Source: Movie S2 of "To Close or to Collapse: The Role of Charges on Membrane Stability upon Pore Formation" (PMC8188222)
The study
The authors make giant unilamellar vesicles (GUVs, cell-sized synthetic lipid bilayers; no living cells) from neutral and negatively charged lipids, porate them with an electric pulse or a detergent, and test how charge, lipid type and the medium affect the membrane's response.

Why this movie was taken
It follows the membrane of one charged GUV after a pulse. The GUV is POPC:POPG 1:1 (half neutral, half negatively charged lipid), with sucrose inside and glucose outside. The membrane carries 0.1 mol% of the fluorescent lipid DPPE-Rh, so brightness in this greyscale epifluorescence view reports membrane lipid. A single DC pulse (3 kV/cm, 150 µs) was given at 17 ms on the printed clock; the first usable frame reads 29 ms, the last 845 ms. Single panel, no scale bar; the GUV is about 30 µm across. The field direction is not marked. A separate, much smaller vesicle is also in the preparation and is not the subject.

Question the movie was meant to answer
What happens to the shape and membrane of a charged vesicle after the pulse, where, and how fast?

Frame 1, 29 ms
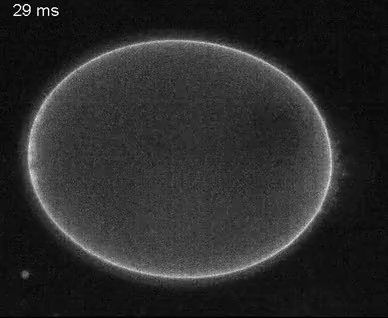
The subject is a single lipid bilayer closed into a sac: half neutral POPC, half negatively charged POPG, with sucrose inside and glucose outside. It has no cytoskeleton or repair proteins, so its response must come from lipid physics: membrane tension, the bilayer's resistance to bending, and the edge tension that normally pulls a pore shut. An applied field charges the bilayer like a capacitor, most strongly at the two ends facing the electrodes. For a vesicle this size, 3 kV/cm can exceed the roughly 1 V at which bilayers porate. In neutral POPC vesicles, micrometre-sized pores usually reseal within tens of milliseconds; the experiment asks whether 50% PG changes that.

Twelve milliseconds after the pulse, the vesicle is stretched into an ellipsoid about 1.3 times longer than wide, where a relaxed, tense vesicle would be nearly spherical. This is probably residual electrodeformation, with the long axis likely along the field, although no pre-pulse shape is available for comparison. The DPPE-Rh rim is essentially continuous, with no clear large pore, though smaller ones could escape detection. Faint lipid haze outside one end may be membrane expelled from a pole, or just out-of-focus light. The dim interior signal comes from membrane above and below focus.

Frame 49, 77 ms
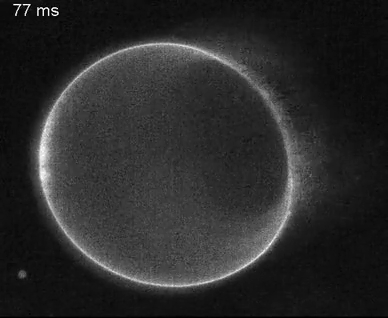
The vesicle first relaxes, then starts to lose contents and membrane. Until about 45 ms it shortens as its waist widens, which keeps the estimated volume nearly constant (assuming symmetry about the long axis), as expected when tension rounds a closed sac. After about 53 ms the waist stops widening but the long axis keeps shortening, mainly at one pole. By 77 ms the vesicle is nearly round, with roughly 13% less estimated volume, so sucrose solution is probably escaping.

The likely exit is a large pore at that pole, mostly off the focal plane: DPPE-Rh signal from membrane above or below focus disappears there in a spreading, curved-edged zone, while the adjacent rim blurs and lipid haze thickens outside. A faint version of this zone was present at 29 ms, so the pore may already have been opening. The haze is probably shed membrane, perhaps carried by outflow. Lipid also accumulates as bright patches at the opposite pole. Sixty milliseconds after the pulse, the damage is growing rather than resealing.

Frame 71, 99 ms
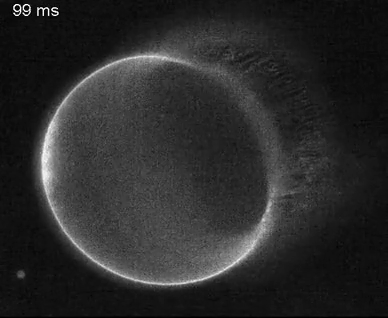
The opening is still enlarging, and the vesicle seems to be dismantling its membrane from that side. Along roughly a quarter of the circumference the sharp DPPE-Rh rim has become a broad, diffuse band that flattens and retreats about 2 µm in 22 ms, while the opposite side barely moves. The membrane-poor zone behind it widens and gains a crisper curved boundary, probably the pore margin above or below focus.

The haze outside now resolves into roughly radial streaks, at least one reaching back to the rim, with a darker gap opening as the rim withdraws. Lipid is therefore probably left behind as fine tubules or fragments rather than all being drawn into the remaining sac, though flow of escaping sucrose could also shape the streaks.

Edge tension should close this pore, but appears too weak. Other work finds that PG lowers edge tension; this movie alone cannot establish that cause. The bright patches at the opposite pole persist, with no clear rupture there.

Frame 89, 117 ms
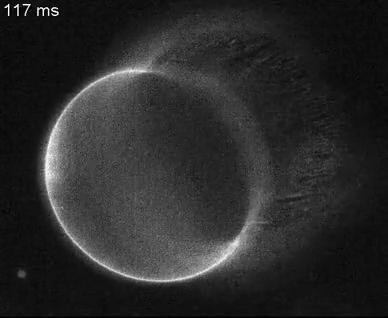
The vesicle is now bursting outright: its mouth widens in both directions while the sac shrinks behind it. The sharp DPPE-Rh rim ends at two points, probably where the pore margin crosses the focal plane. Over 18 ms each has receded roughly 5 µm along the contour, opening the gap from about a quarter to a third of the circumference.

At the upper margin the rim now forks, and a diffuse lipid sheet runs outward from it. At the lower margin, fine strands extend outward, at least one reaching the edge. These attachments strengthen the idea that membrane is shed at the moving margin, probably as tubules. The streaks stay near where the vesicle wall was, drifting slightly outward, so they look left behind, with outflow perhaps adding that drift.

Such a large opening should release internal pressure quickly, so continued growth suggests pressure is not the only driver. Weak edge tension, or a curvature preference favouring tubules, could contribute; neither is measured here. The opposite pole remains intact.

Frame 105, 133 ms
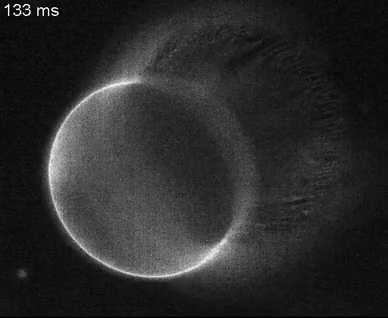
The vesicle keeps disassembling, but its mouth is no longer clearly widening: the whole sac is now contracting. In 16 ms the DPPE-Rh outline shrinks by about 7–8% in both directions, as membrane is lost at the margin and contents presumably leave through the mouth. The two rim ends recede, yet the gap between them stays nearly constant in width, so its share of the circumference rises only slightly. The blurred mouth side still retreats fastest, about 2 µm, but the opposite wall now moves inward too, by roughly 0.5 µm.

The remaining rim stays smooth and circular, suggesting that the fluid bilayer flows and rounds up as area is removed. Diffuse lipid sheets fan from both rim ends, strongest at the upper fork, and the streaks drift further outward, consistent with shedding plus outflow. At the opposite pole, the bright patches blur into a broad, weaker band; that lipid may be redistributing into the membrane, though movement out of focus could look similar.

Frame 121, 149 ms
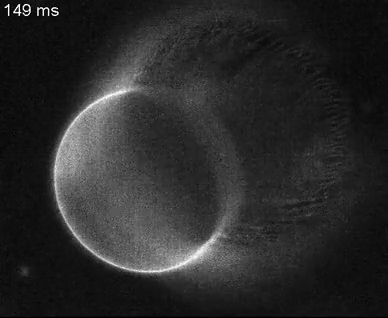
The vesicle continues to contract, now almost in proportion: over 16 ms its outline loses about 7–9% in both directions, and the mouth narrows by a similar fraction. This does not look like resealing, because the open share of the circumference barely changes. A bilayer can compress by only a few percent, so an approximately 15% loss of area at nearly constant shape means lipid is leaving the sac. The remaining DPPE-Rh rim does not brighten as it would if it were folding or thickening.

The mouth side retreats about 1.5 µm and the opposite wall about 0.7 µm, roughly the previous pace. Fresh striations appear in the strip just vacated by the lower margin, while the older outer streaks drift slightly farther away. That supports shedding at the edge, probably as tubules, with escaping sucrose solution pushing the debris outward. The bright lipid at the opposite pole spreads further along the wall, without any rupture there.

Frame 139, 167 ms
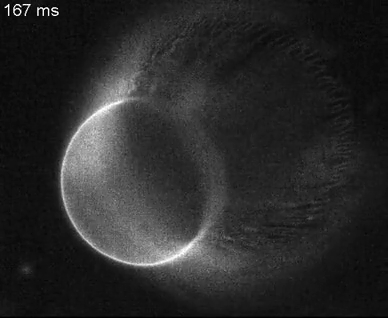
The vesicle keeps consuming its own membrane at a nearly steady edge speed, with no sign of resealing. Over 18 ms the sac shrinks by about 12% along the mouth axis and 9% across it. The mouth side retreats roughly 1.9 µm and the opposite wall 0.7 µm, close to the earlier pace of about 0.1 µm/ms at the mouth. Because the sac is smaller, that pace now removes a larger fraction, about 20% of its area. Loss therefore seems to be set at the pore margin, probably by a balance between the forces driving lipid off the edge and viscous drag.

The mouth narrows by about 9%, in step with the sac, so its open share stays nearly constant. Finely textured debris appears just outside the upper margin where membrane has withdrawn, and the lower streaks become longer and more numerous, so both margins are probably shedding. The older outer streaks drift slightly farther out, consistent with continuing outflow. The remaining DPPE-Rh rim stays smooth and intact.

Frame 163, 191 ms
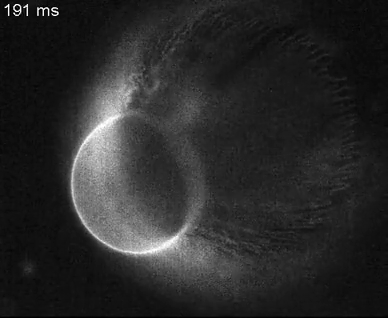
The vesicle keeps unravelling from the pore margin at a steady pace, and the lipid being shed there is becoming more visible. Over 24 ms the sac loses about 18% of its length along the mouth axis and 16% across it, roughly 30% of its area. The mouth side retreats about 2 µm and the opposite wall about 1 µm, close to earlier speeds. The mouth shrinks nearly in step, so there is still no resealing.

Beside the upper margin, the fine debris coarsens into tortuous, rope-like threads, while haze brightens along both flanks. At the lower margin, strands run back to the rim itself. This strengthens the case for tubules forming at the edge, probably folding or tangling once released, though the threads could also simply be coming into focus.

The opposite wall moves inward without leaving DPPE-Rh behind, so that pole is probably not losing membrane; its lipid likely flows within the bilayer toward the mouth.

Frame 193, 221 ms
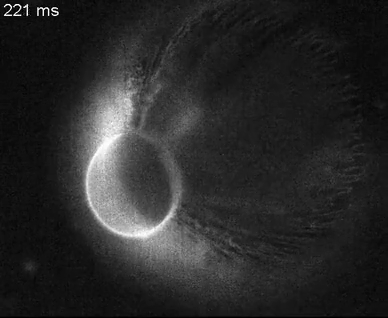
The vesicle keeps feeding its membrane into the shed lipid, and its collapse is now fast relative to what remains. In 30 ms the sac loses about 30% of its length along the mouth axis and 25% across it, nearly half its projected area. Absolute speeds hardly change: the mouth side retreats roughly 2.6 µm and the opposite wall 1.5 µm. This again fits removal limited at the margin rather than by the amount of membrane left.

At the upper margin, the tangled threads give way to straighter strands, at least one joined to the sac and trailing back toward the old wall position. The retreating edge is probably drawing them taut, supporting membrane continuity between sac and shed lipid. The flanking haze also brightens there.

The mouth-side DPPE-Rh band narrows and looks more ring-like, but the membrane-poor zone shrinks only in proportion to the sac. The margin has probably come closer to focus as the sac shrinks, so this is not evidence of resealing.

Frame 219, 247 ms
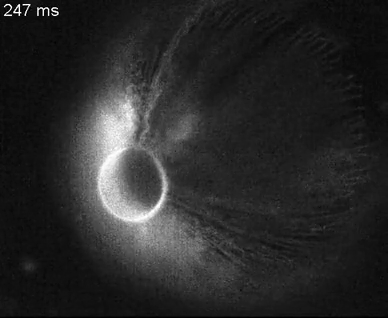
The vesicle goes on shedding itself, losing about 28% of its diameter in each direction and nearly half its projected area in 26 ms. It is now contracting almost concentrically: the mouth side retreats about 1.5 µm and the opposite wall about 1.3 µm, so the mouth side has slowed and its lead is mostly gone. Probably the sac, tethered to shed lipid and no longer expelling much sucrose, feels fewer one-sided forces, though this is a guess.

The mouth-side DPPE-Rh rim sharpens into a nearly complete ring, yet the membrane-poor zone still fills about the same fraction of the sac. This mimics closure, but a sealed sac should stop losing area, and this one has not.

Long strands still converge on both margins. The upper one has become wavy by the end, so my earlier suggestion that the edge pulls it taut looks too strong; slack, newly released tubules fit better. The haze now wraps around the intact side too, probably membrane shed above or below focus.

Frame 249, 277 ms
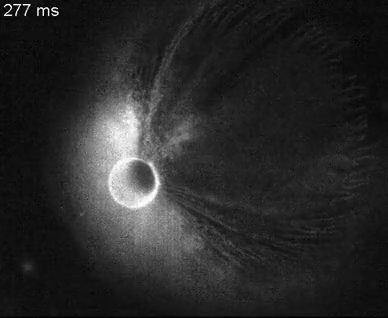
The vesicle is still losing membrane, but its mouth now appears to be shrinking faster than the sac, the first hint that the pore might close. In 30 ms the sac loses about a quarter of its width and a third of its height, roughly half its projected area, and becomes nearly circular. The membrane-poor zone falls from about half of that outline to about a third. Edge tension pulls harder on a smaller pore, so it may be gaining ground; a tilt of the sac or overlying haze could look similar, and continuing area loss argues that the mouth is not yet sealed.

Both sides now move inward about 1 µm, so the mouth side, once near 0.1 µm/ms, has clearly slowed; the earlier steady-speed picture no longer fits.

At the lower margin, strands converge on the mouth-side rim, which brightens locally, consistent with lipid gathering where probable tubules attach. The upper debris looks granular and tangled, with a fibrous patch beyond it, while the older outer streaks drift slightly outward.

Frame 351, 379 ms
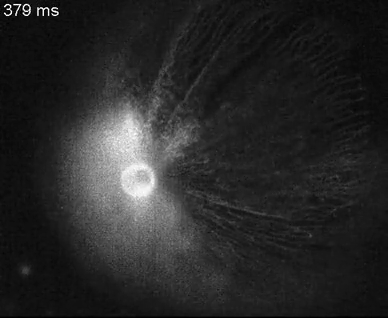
The vesicle's disassembly is running down, but its mouth probably stays open as a small hole. The sac loses roughly another third of its diameter and over half its projected area, unevenly: about 37% of area goes by 311 ms, and only about 14% over the last 34 ms.

The membrane-poor zone first narrows faster than the sac, reaching about 40% of its width by 311 ms. After that it keeps this share while its contrast fades. A closing pore should go on narrowing, and a sealed sac should stop shrinking; neither happens. DPPE-Rh signal from overlying lipid, or a change of focus, is therefore a likelier cause of the fading than resealing. A shorter pore margin, crowded with attached lipid, may release membrane more slowly, though this is a guess.

The mouth side nearly stalls, moving only about 0.5 µm in 102 ms, while the opposite wall advances about 1.5 µm. This reverses the earlier asymmetry and shifts the small sac toward its mouth, perhaps through drag or pull from attached lipid.

Fine strands become visible just outside the mouth, and the upper debris grows more fibrous, probably released tubules relaxing, spreading or entering focus.

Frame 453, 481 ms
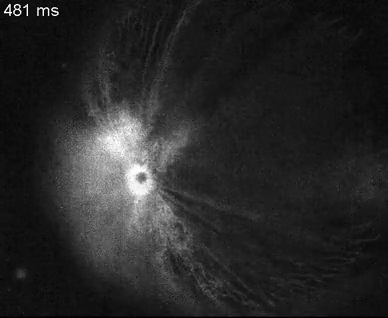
The vesicle has not sealed: it is still slowly losing its last membrane through what is probably a persistent pore. The sac shrinks gradually, losing about 15% of its diameter and roughly 30% of its projected area in 100 ms, far slower than before. The membrane-poor zone sharpens into a small, dark, round hole about a third as wide as the sac. A small lipid spot lying apart from the vesicle also regains a crisp image around 430–455 ms, so returning focus, rather than a new opening, probably reveals the hole. The hole could instead be the lumen of a thick-walled remnant, but a sealed sac should not keep shrinking.

The surrounding DPPE-Rh rim becomes thicker, brighter and ragged, suggesting lipid crowds there, perhaps as closely packed tubule bases. Strands fan from the mouth side, and the haze on both flanks resolves into fibrous tangles, supporting its origin as shed membrane. The oldest streaks fade, probably drifting out of focus.

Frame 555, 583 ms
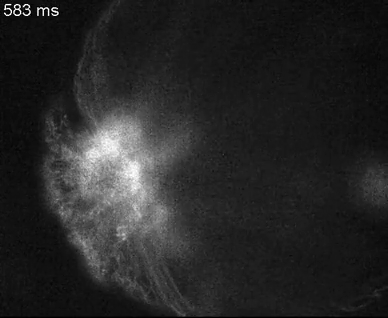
The vesicle's remnant slips from view as the focal plane moves, and the shed lipid around it comes into focus instead. The DPPE-Rh ring and its dark hole are clear at 497 ms and less distinct by 515 ms. By 533 ms they are reduced to a compact bright patch with a notch on the mouth side, which then blurs away. The small lipid spot apart from the vesicle vanishes over the same frames, while a different blurred body brightens beyond the old mouth side. A change of depth therefore explains the loss of the ring at least as well as a final collapse, and the remnant may still be there out of focus.

Beside and behind the former sac, the haze resolves into a dense, fibrous mesh with a sharp, curved outer edge. This supports the earlier idea that membrane was shed above or below focus, probably as tubules. From about 533 ms the mesh keeps roughly the same extent, and long strands still arc away from it. The lipid therefore stays together rather than dispersing, and no large vesicle visibly re-forms.

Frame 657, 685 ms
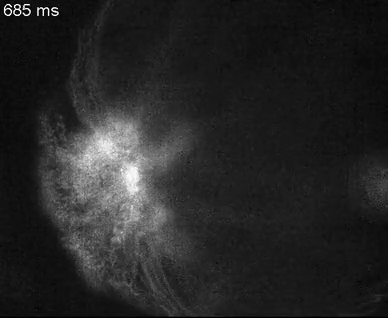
The vesicle's shed lipid stays as a coherent, three-dimensional tangle with little visible rearrangement. The focal plane appears to sweep away and back. Around 633–651 ms the mesh's outer edge is crisp while its core blurs, and by 685 ms the inner fibres and lower strands sharpen again, much as they looked on the way out. These are different depths of one structure rather than fibres dissolving and re-forming. The shed DPPE-Rh-labelled membrane therefore probably lies along a curved surface near the old vesicle wall, with denser lipid further in. That is the arrangement expected if membrane turned into tubules where it stood, instead of being carried away.

The round body beyond the old mouth side is clearest mid-sweep and fades again, so it is a separate object at that depth. At the former sac no ring or dark hole is visible yet, only the compact bright patch. With the focus still away from the sac's earlier plane, that neither shows nor excludes a surviving remnant.

The mesh edge and the upper strands shift outward only slightly, and those strands look more splayed by the end, as slack tubules might, but focus contributes. Lipid connections probably hold the tangle together.

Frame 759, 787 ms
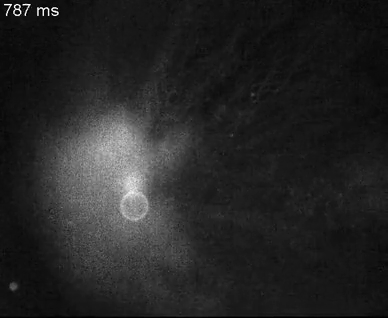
A small, thick-walled remnant of the burst vesicle is still there, with its opening toward the mouth side. As the focal plane moves to another depth, the compact patch resolves at 701 ms into a bright ring notched toward the mouth side, then a rounder ring at 719 ms, before blurring again. The notch could be the persistent pore, and the thick rim crowded lipid. The remnant is roughly a quarter narrower than at 497 ms, so it probably kept losing membrane slowly while out of focus, although depth also affects its apparent size.

A dense fan of fine, wavy strands becomes visible on the mouth side from about 719 to 753 ms, some converging on the remnant. Much of the lost membrane therefore probably lies there as tubules left along the retreat path, rather than newly made.

By 769–787 ms a thin-walled round vesicle, about 3 µm across, sharpens beside the blurred remnant. It is not a product of the burst: the study describes the much smaller vesicle at the end of this movie as another one, already present. Its appearance reports the new depth of focus, not resealing of shed lipid. Strands and mesh likewise fade with focus, not dissolution.

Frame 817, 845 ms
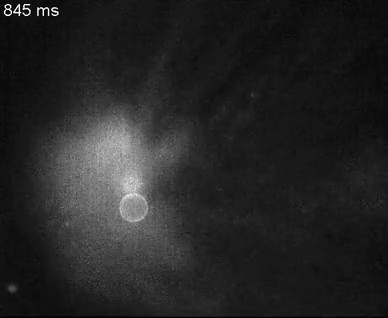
The burst vesicle's products are now at rest, with no further shedding, fusion or re-formation visible in the last 58 ms. The thin-walled round vesicle, a bystander that was already in the preparation, keeps a smooth, unbroken DPPE-Rh rim and the same diameter within measurement error. It shows what an intact bilayer looks like here, whereas the porated sac had lost about 30% of its projected area in 100 ms even at a late, slow stage.

The bystander lies beside the blurred patch that probably holds the thick-walled remnant. Any shift is very small and shared with the distant lipid spot, so this is common drift rather than evidence of a tether. The strands fade further, probably through defocus, while the haze keeps its extent.

Overall, a pore at one pole grew instead of resealing, and most of the membrane was shed, probably as tubules, within about 300 ms. Weak edge tension from PG fits: other work measured about 23 pN at 50% PG against 40 pN for neutral PC membranes (PMC9710609). Edge tension was not measured here, so this movie alone cannot prove the cause.

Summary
The vesicle is a fluid bilayer with no cytoskeleton or repair proteins, so membrane tension, bending resistance and pore-edge tension decide whether it reseals. At 29 ms, 12 ms after the pulse, it was a nearly continuous ellipsoid. It relaxed until about 45 ms, then lost volume as a probable pore opened at one pole. By 117 ms the mouth took up about a third of the visible circumference.

From 133 to 221 ms the sac shrank while its remaining DPPE-Rh rim stayed smooth and the mouth's share of the rim stayed nearly constant. Lipid therefore probably flowed to the pore margin and left there, mostly as tubules, forming streaks and strands. Over 90% of the sac's projected area was gone by 247 ms. Shrinkage then slowed, but a thick-walled remnant still had a hole at 481 ms, and it reappeared, smaller, at 701–719 ms as focus shifted. By 845 ms no further shedding was visible around the tangle of lipid. The thin-walled round vesicle seen at the end is a separate one that was already in the preparation.

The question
The movie answers it partly. Shape, place and speed are fairly clear: the vesicle opened at one pole instead of resealing (77–117 ms), its mouth side retreated at about 0.1 µm/ms (99–221 ms), and the sac collapsed to a small open remnant (481 ms). Distances rely on the approximate 30 µm diameter.

Shed strands are visible. The study identifies them as tubules, but their tubular structure is not resolved here. Pore initiation was not resolved, because the first usable frame comes 12 ms after the pulse and the mouth lay largely out of focus. The unmarked field prevents assigning the pole to an electrode. Other work finds edge tension of about 23 pN at 50% PG against 40 pN without PG (PMC9710609), and neutral POPC pores that reseal within about 50 ms (PMC10919074). Bursting fits weak edge tension, but this movie alone cannot show that PG caused it.

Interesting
First, the sac lost diameter at a nearly steady 0.12–0.15 µm/ms from 99 to 247 ms while becoming more than three times smaller, then slowed. Shedding may be limited by drag at the margin rather than by the membrane left, until the mouth becomes small. Confidence is moderate. Varying medium viscosity and vesicle size, with fast volumetric imaging, would test this.

Second, only one pole visibly opened, while bright lipid patches gathered at the opposite pole (77–117 ms) and later spread. In the study's other movies, the pole opposite the opening also brightens in a charged vesicle that does not burst and in a neutral POPC vesicle held in agarose. Brightening is therefore not specific to bursting or to a highly charged membrane. Lipid displaced from the opened pole could explain it, as could tilt or defocus. Confidence is low. Marking and reversing the field, with volumetric imaging, would test this.

Third, the hole stopped narrowing relative to the sac: it stayed roughly a third to two fifths of the sac's width from 311 to 481 ms while the sac slowly shrank. Edge tension may be nearly balanced by lipid crowded at the margin, so even a micrometre-sized pore fails to close. Confidence is low to moderate, because haze and focus affect the hole's apparent size. Imaging the remnant in three dimensions, with a dye outside to report when it seals, would test this.

